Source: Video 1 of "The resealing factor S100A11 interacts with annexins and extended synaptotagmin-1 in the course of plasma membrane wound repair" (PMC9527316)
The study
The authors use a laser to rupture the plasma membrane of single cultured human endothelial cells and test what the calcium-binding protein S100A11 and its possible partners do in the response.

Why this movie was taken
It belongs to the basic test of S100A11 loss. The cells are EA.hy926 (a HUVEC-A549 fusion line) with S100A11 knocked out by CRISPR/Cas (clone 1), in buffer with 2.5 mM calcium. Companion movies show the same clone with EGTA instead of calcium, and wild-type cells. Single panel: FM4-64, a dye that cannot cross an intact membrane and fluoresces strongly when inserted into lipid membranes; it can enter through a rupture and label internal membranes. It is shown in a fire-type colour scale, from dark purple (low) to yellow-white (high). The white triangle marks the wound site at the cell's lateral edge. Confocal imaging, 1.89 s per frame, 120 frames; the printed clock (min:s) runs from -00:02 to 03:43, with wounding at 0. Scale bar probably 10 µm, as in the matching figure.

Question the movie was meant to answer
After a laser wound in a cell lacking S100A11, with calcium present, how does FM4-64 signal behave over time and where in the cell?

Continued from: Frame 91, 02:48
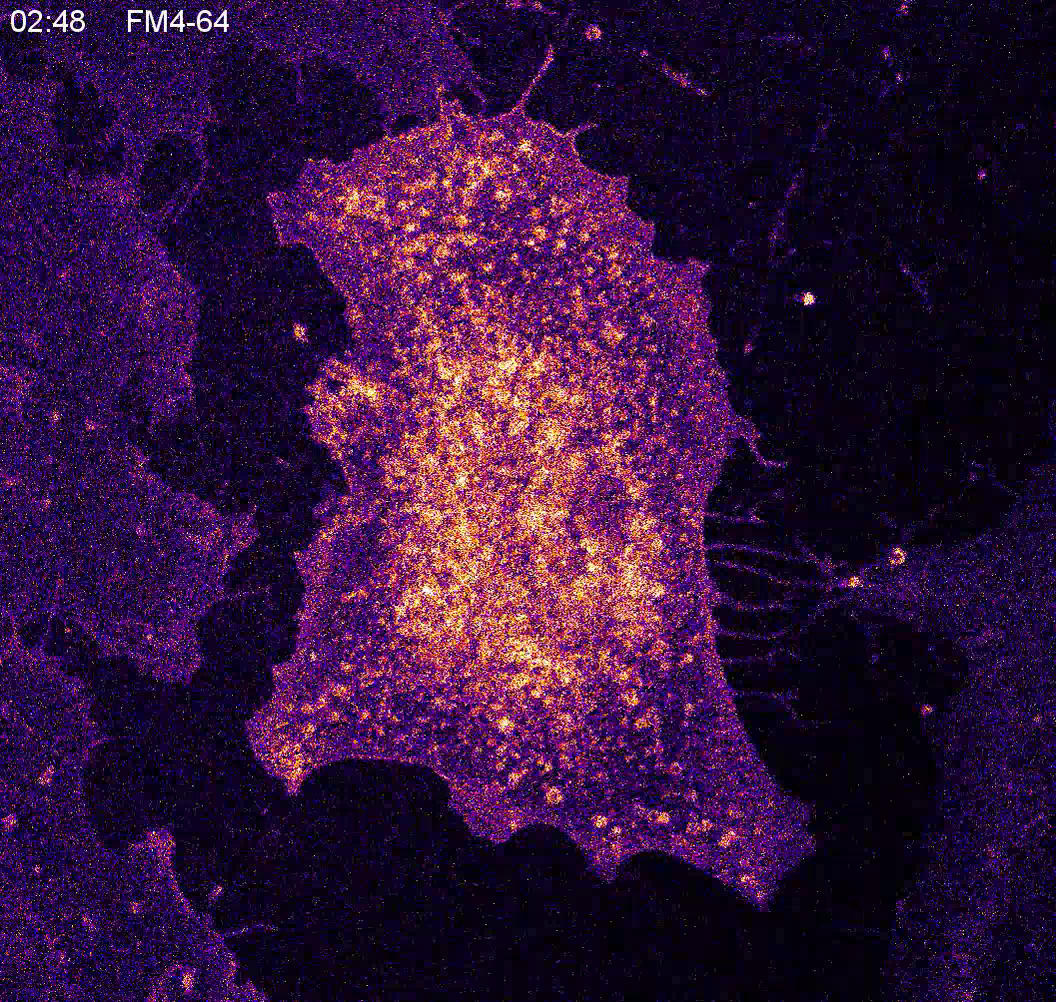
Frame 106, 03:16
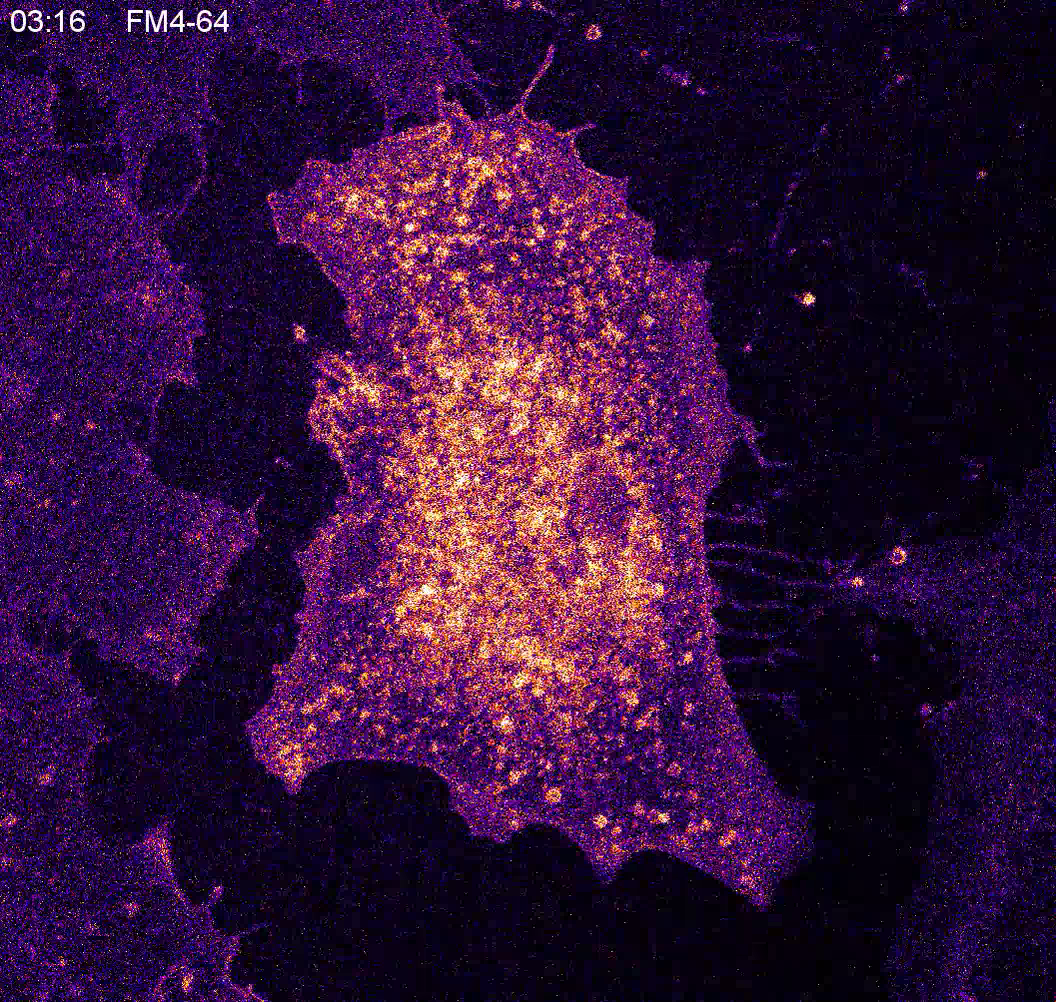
The S100A11-null cell's FM4-64 label is now nearly level. The central cytoplasm gains only about 2% past three minutes, little more than slow fluctuation. Any remaining leak adds little net dye, though membranes nearing saturation could also flatten the rise. The near-stability does argue against renewed large-scale rupture.

The membrane at the wound is still being remodelled. The flap over the old notch lengthens by about another 1 µm and by 03:16 carries distinct finger-like folds, with the dark remnant of the notch still lying between it and the lobe. In about 90 seconds it has advanced roughly 2 µm. Cortical actin recovering beneath the membrane could push out such ruffles or filopodia; alternatively, slack membrane may simply be unfolding. The lobe stays attached, and no piece is visibly shed.

The puncta at both ends stay discrete and sharpen slightly, so organelle sorting is slow by now. The neighbour facing the wound draws back locally until about 03:03, losing the thin fibre that had spanned its bay, yet remains dim: its edge is motile and its membrane intact.

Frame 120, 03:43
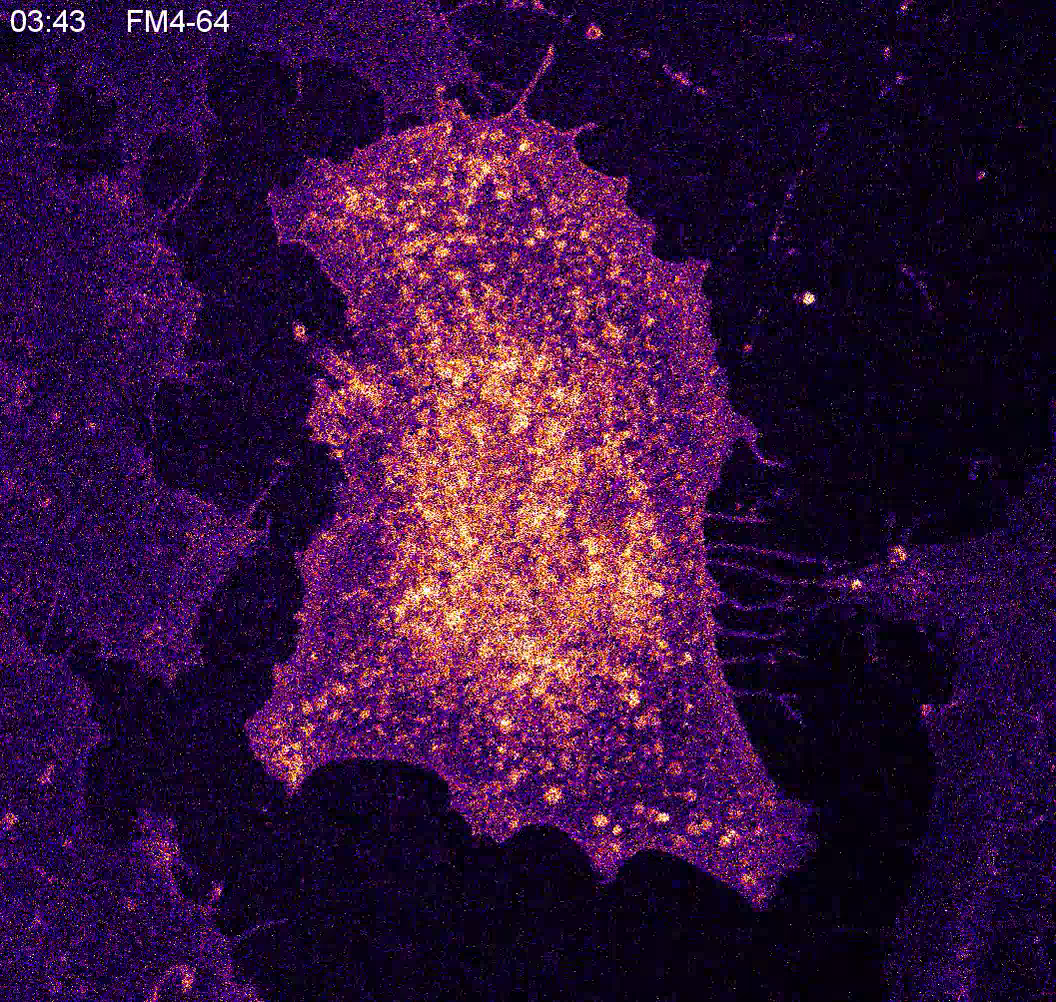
The S100A11-null cell ends the movie with its FM4-64 label still creeping up. The centre gains about 3% in this last interval, perhaps partly from a small focus shift. Overall, dye entered from the wound within seconds, spread to membrane-rich cytoplasm and rose ever more slowly, but central label still grew by about 15% between 01:51 and 03:43 and never clearly levelled off. In endothelial cells a plateau of FM dye is read as successful repair and a continuing rise as failure [PMC10161044]; this curve lies between, fitting late or incomplete resealing. In the companion wild-type movie with calcium, the interior hardly changes after the wound, which suggests that this cell's leak is abnormally large, though wounds differ from cell to cell.

At the wound, the lobe stays attached and the flap keeps its finger-like folds, which neither retract nor lengthen much further. Gathered membrane therefore remains nearly four minutes after injury, with no visible shedding. The puncta toward both ends persist, and those in the upper end look slightly less crisp, possibly from the same focus drift.

The neighbour facing the wound lengthens a thin process to about 5 µm, probably an actin-driven filopodium. It stays dim, so its membrane appears intact and its motility normal. One such process does not show a response to the wound; the same corner extended others earlier.

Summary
The plasma membrane keeps calcium and FM4-64 out of the cytosol. When it tears, dye entering through the hole binds internal membranes, while calcium entering by the same route should trigger repair. Before wounding (-00:02) this S100A11-null cell is dim. By 00:01 its edge is notched, and by 00:03 a bright membrane focus sits at the wound. Internal label rises most strongly near the wound but is already detectable on the far side, about 30 µm away, by 00:03–00:05. It then concentrates in the thick, membrane-rich central cytoplasm by 00:28. One corner draws in by 2–3 µm meanwhile, while the rest of the far outline holds. Label keeps rising ever more slowly to 03:43, without a clear plateau. Internal membranes resolve into separate puncta, some ring-like from about 01:20. From about 01:50 a thin flap grows outward over the notch, lengthens by about 2 µm and carries finger-like folds by 03:16. The cell stays attached without gross swelling or collapse, and its neighbours never brighten.

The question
FM4-64 first rises at the wound (00:01–00:03) and crosses the cell within about 5 s. It becomes strongest in the central cytoplasm (00:28). Central gain per half minute falls from about 25% (to 00:54) to 15% (to 01:23), 6% (to 01:51 and again to 02:19) and then 2–3%, so label still climbs by about 15% between 01:51 and 03:43. Puncta toward both ends also become labelled, while the thin periphery stays dimmer. The movie answers clearly where and when the signal appears. It answers repair only partly: the long rise fits slow or incomplete sealing, but dye redistribution could prolong it, and saturation could cause the slowing. In endothelial cells a plateau is taken as repair and continued rise as failure [PMC10161044]. The companion movies support a repair defect here. In the wild-type cell with calcium, dye near the wound peaks by about 00:09 and falls back by 00:43, leaving a small bright focus and an almost unchanged interior. Wild-type and null cells in EGTA both keep loading to the end. These are single cells with wounds of unknown size, so they illustrate the effect of S100A11 loss but do not measure it.

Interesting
1. Internal membranes become separate, sometimes ring-like bodies about 1 µm across (01:20–02:48), while the gaps between them do not darken. These could be dye-loaded endosomes or lysosomes, or mitochondria or ER fragmenting under calcium load. I am confident of the pattern but not of the organelle. Mitochondrial, ER and lysosomal markers with a calcium reporter would separate these.

2. One corner at the end nearer the wound draws in between about 00:07 and 00:28, then holds, while other far edges and the retraction fibres keep their positions. Local calcium-activated myosin, or lost adhesion, could cause it. I am fairly confident of the shape change and that it is local, but not of its cause. Blebbistatin or ROCK inhibition, with labelled myosin and adhesions, would test it.

3. The wound lobe is retained, and a flap with finger-like folds grows over the old notch from about 01:50 to 03:16, at roughly 1.5 µm per minute. Recovering cortical actin may push it out, or slack membrane may unfold. Confidence in the growth is high, in the mechanism low. Imaging F-actin, with Arp2/3 or formin inhibitors added after wounding, could distinguish these, and an independent impermeant dye added late would test whether the lobe is sealed.

